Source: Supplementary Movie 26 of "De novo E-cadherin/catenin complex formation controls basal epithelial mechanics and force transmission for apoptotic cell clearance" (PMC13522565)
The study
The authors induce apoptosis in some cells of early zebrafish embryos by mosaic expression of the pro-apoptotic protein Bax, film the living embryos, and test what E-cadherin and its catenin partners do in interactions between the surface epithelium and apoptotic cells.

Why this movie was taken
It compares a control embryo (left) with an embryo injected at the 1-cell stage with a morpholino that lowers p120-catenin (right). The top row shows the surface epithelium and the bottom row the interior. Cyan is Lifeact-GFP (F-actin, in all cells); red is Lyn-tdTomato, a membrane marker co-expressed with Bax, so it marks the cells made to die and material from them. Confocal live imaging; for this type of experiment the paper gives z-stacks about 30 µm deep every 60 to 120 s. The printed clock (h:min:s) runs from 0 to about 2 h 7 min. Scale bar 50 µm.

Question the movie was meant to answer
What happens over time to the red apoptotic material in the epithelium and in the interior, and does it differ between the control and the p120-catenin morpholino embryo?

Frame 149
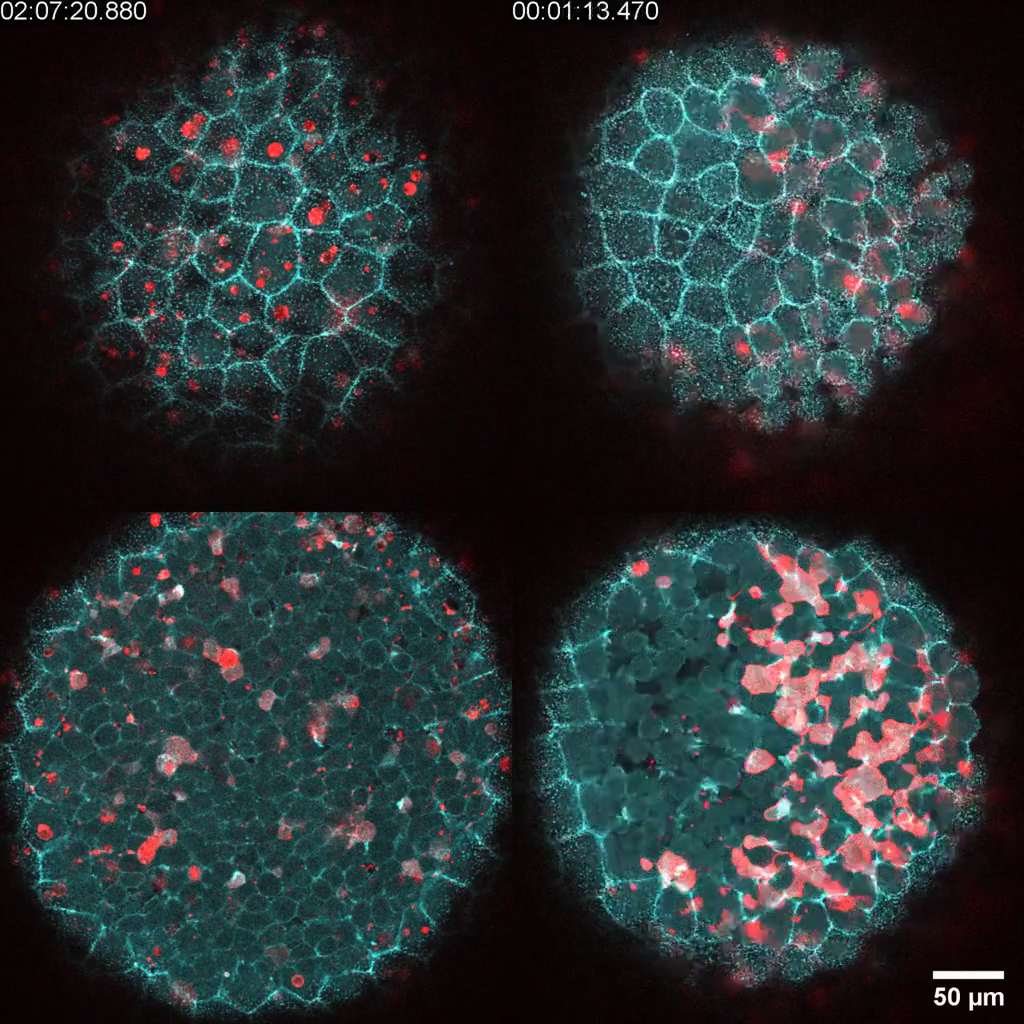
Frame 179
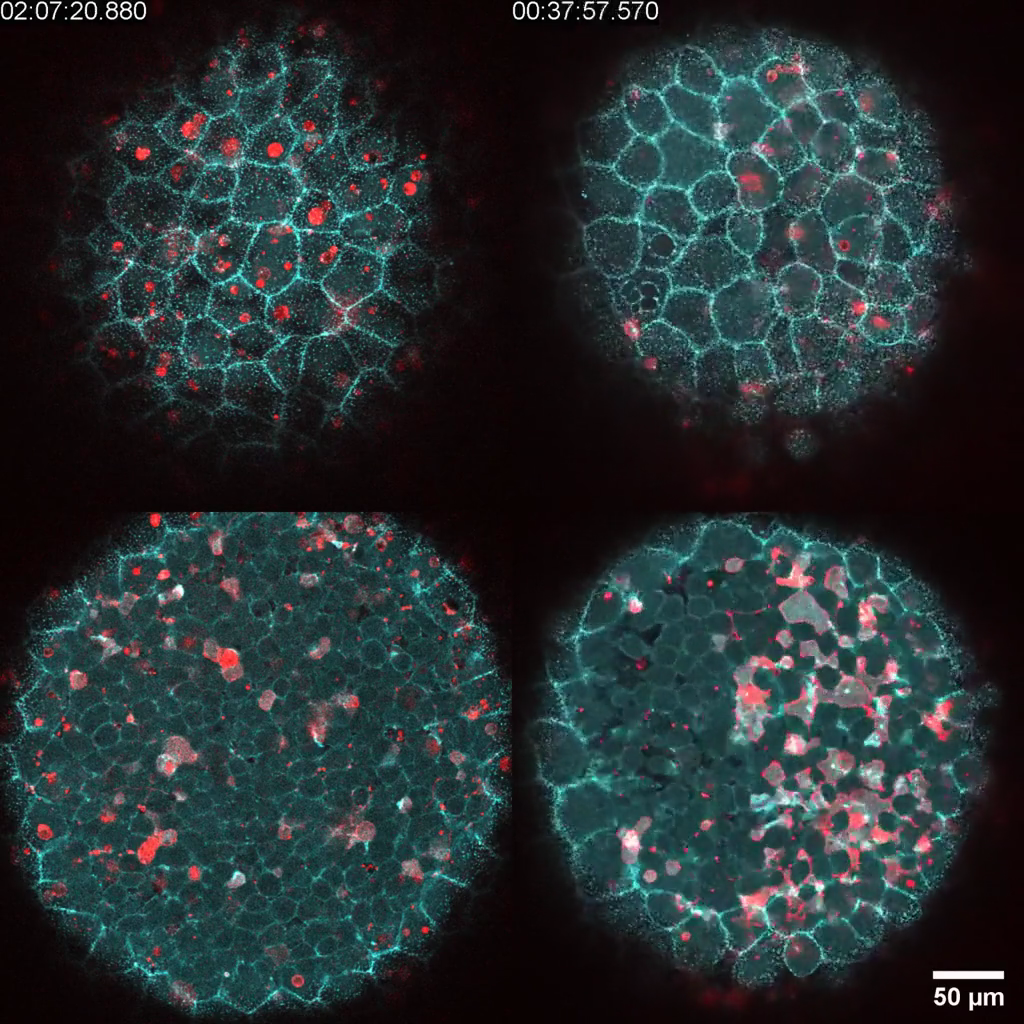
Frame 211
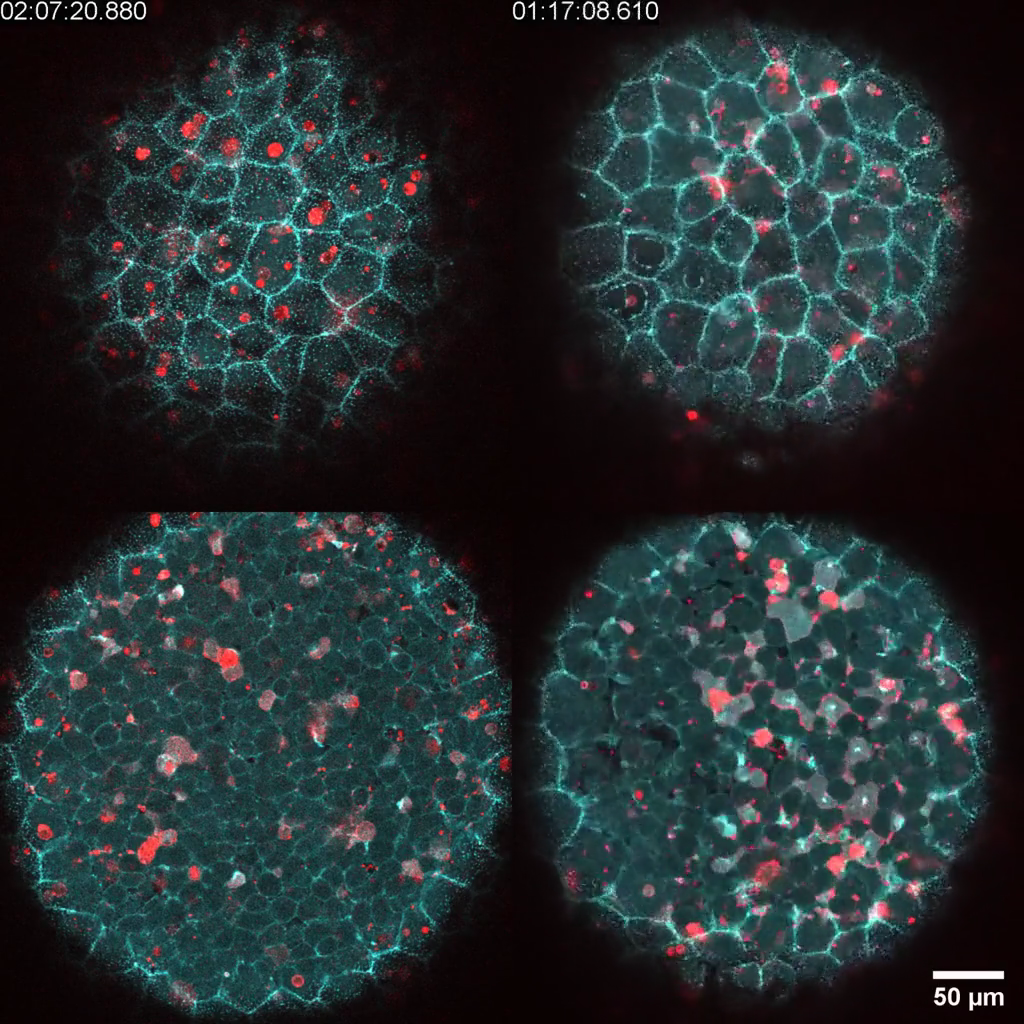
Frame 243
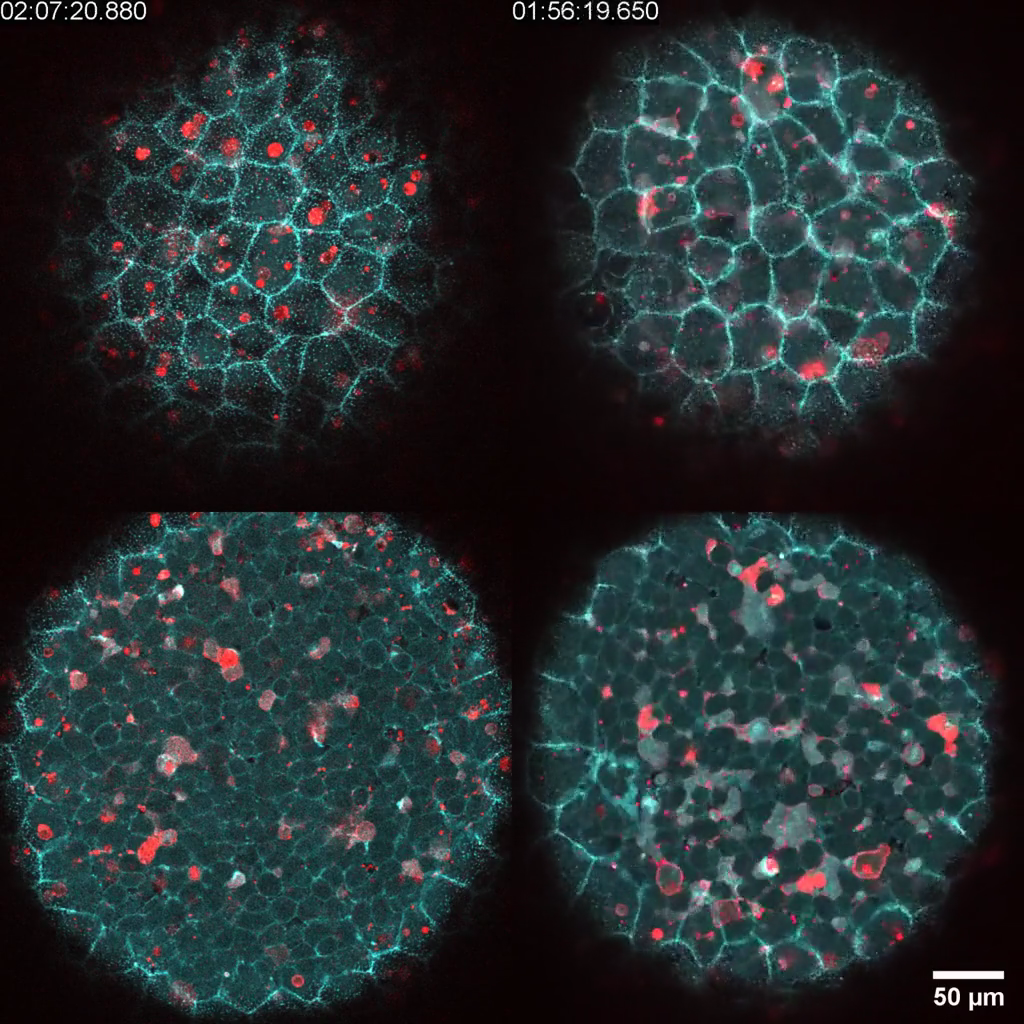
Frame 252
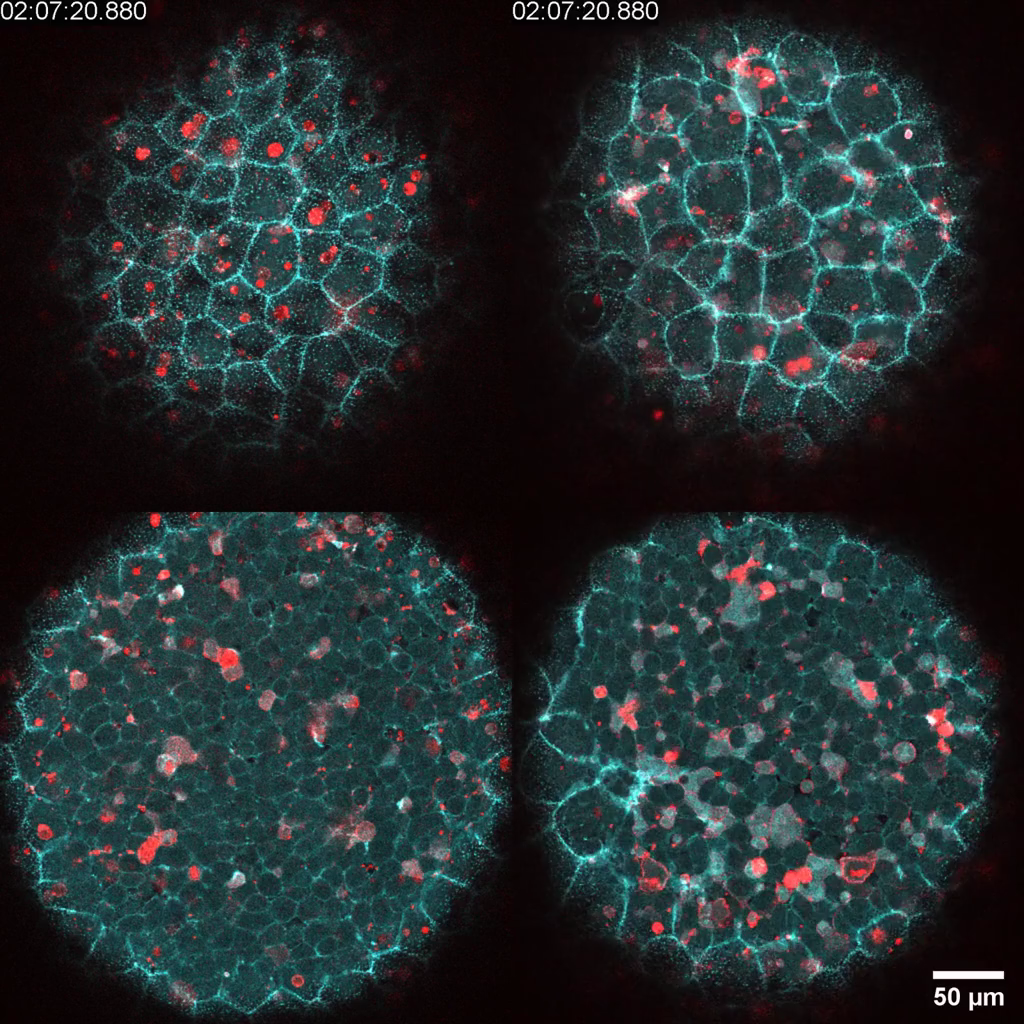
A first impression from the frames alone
A large vacuole shrinks as a thick F-actin ring and radiating cables form basally. Seen: within about 15 minutes the largest vacuole shrinks at the surface, while the deeper section of the same region gains a bright F-actin ring with cables spreading to neighbouring epithelial borders, touching pale masses. Elsewhere the margin shows only ordinary junctions. Established: rings of actomyosin can close wounds, extrude cells or drive basal constriction. Inference: the cell may be contracting basally or descending, or its vacuole may have discharged toward the interior. An oblique section reaching the junctions of bulging cells could look similar.

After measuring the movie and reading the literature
Vacuole-bearing surface cell narrows; actin ring appears below
In 1 cell of 1 zebrafish embryo lacking p120-catenin, a surface cell holding a large vacuole narrowed over about seven minutes while a bright actin outline appeared 6 micrometres lower, which may be real contraction or partly the cell sinking through the two fixed optical sections.

This is one event in one cell of one embryo, and the test that would settle its cause, reslicing the original stack with a myosin marker, cannot be run on this film.

On the lightly loaded side of the p120-catenin morphant, a vacuole grows for about half an hour inside a surface cell. At about frame 239 the cell changes quickly. In the surface section its outline falls from about 1076 to 710 square micrometres within some seven minutes, ending near 598 (hand-drawn), and an independent template fit agrees, at about 0.8 scale. In the lower section a faint rim centred on the cell doubles in brightness and narrows from about 20 to 14 micrometres radius. A blind search of that panel ranks the site first, and six of six comparison windows end dimmer. The change is not a gain, drift or frame-order fault.

The first description needs narrowing. The vacuole's apparent shrinkage partly reverses, and a lumen remains. 'Basal' is too strong: the sections lie only 6 micrometres apart, so at the curved margin the lower one cuts through the sides of epithelial cells. The 'cables' are borders shared with neighbours.

Two explanations are nearly tied. Contraction and rounding is slightly favoured: the ring narrows with time, and in three of five later frames it best fits the earlier surface outline at 0.8-0.9 rather than full size. The source reports contact-linked apical shrinkage in E-cadherin morphants, with areas that bracket this cell closely (Supplementary Fig. 6B), and excess basal myosin in p120 morphants. But several measurements favour local sinking of a domed cell through two fixed sections: the deep limb steps inward at four of eight rows, including the cell's own, surface junctions fade, and a neighbour's outline enters the same plane. A sinking dome would also look smaller at the surface. Both may act together. What is seen is the narrowing and the bright outline; contractility, ownership of the ring and a trigger by dying material are untested.

Extrusion is known in this tissue, with a ring that tightens around a laser-damaged cell within minutes (PMC5665469). Here the ring plateaus and the cell is still present when filming ends. Discharge of the vacuole has no positive evidence.

The ring did not recur in the main control half or in the movies that could be compared, but no other film combines p120 loss with an F-actin marker. Five strong actin rises elsewhere were inspected; none was an epithelial ring. The source describes the broader phenotype for E-cadherin loss, not this event. What remains new is a single-cell time course, of modest interest until repeated.

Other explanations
1. Local sinking, tilt or flattening of a domed cell, so that both fixed sections cut it higher up and its junctional belt enters the deep one: about 40%, raised from my first estimate. FOR: limb steps at 4 of 8 deep rows, fading surface junctions, neighbour outline entering, dimming to the north; a domed cell would also look smaller at the surface. AGAINST: ring keeps narrowing (27 to 20 px), deep match below scale 1 at 241, 244 and 252, other margin windows change much less, far surface windows steady. Reslicing the stack would decide it.
2. Purse-string of neighbours around a failing cell, start of extrusion or ingression: about 10%. FOR: such rings form and tighten within minutes in this tissue (PMC5665469). AGAINST: ring plateaus, cell present at both levels at 252, no red membrane marker or fragmentation seen in it.
3. Vacuole discharge inward: about 3%. Lumen persists; nearby gap closes rather than opens; no tracer.
4. Display, compression or repeated-frame artefact: about 2%.

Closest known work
Nearest opened: PMC13522565 (source): same movie and tissue; population-level apical shrinkage and rounding in E-cadherin morphants and basal myosin excess in p120 morphants. What is left as new is one time course of one vacuolated cell narrowing with an F-actin outline after p120 loss. PMC5665469 (opened): Lifeact/myosin ring around a laser-damaged enveloping-layer cell within about 120 s, tightening until outward extrusion; same tissue and timescale, but different trigger and a completed outcome. PMC2700972 (EpCAM, enveloping-layer basal protrusions) and PMC3008747 (cofilin 1, enveloping/deep layer adhesion): search openings only, not opened.

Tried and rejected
Global focus, gain or frame-order jump: rejected. My earlier claim that the limb was unchanged near the cell: withdrawn after a check. My earlier statement that sinking could not explain a smaller surface outline: withdrawn, a domed cell would do so. Uniqueness by raw score: rejected; local cyan rises reach 0.28 in Movie 17 and 0.23 in Movie 23, on differently exposed panels with one fixed threshold. Five such sites were viewed (2 main control, 1 Movie 17 control, 1 alpha-catenin, 1 E-cadherin morphant): 0 of 5 is an epithelial ring; they are actin on free dying cells, protrusions or ordinary margin borders. Myosin counterpart in Movie 25: patches and belts, no clear ring. Automated vacuole area after frame 240: discarded.

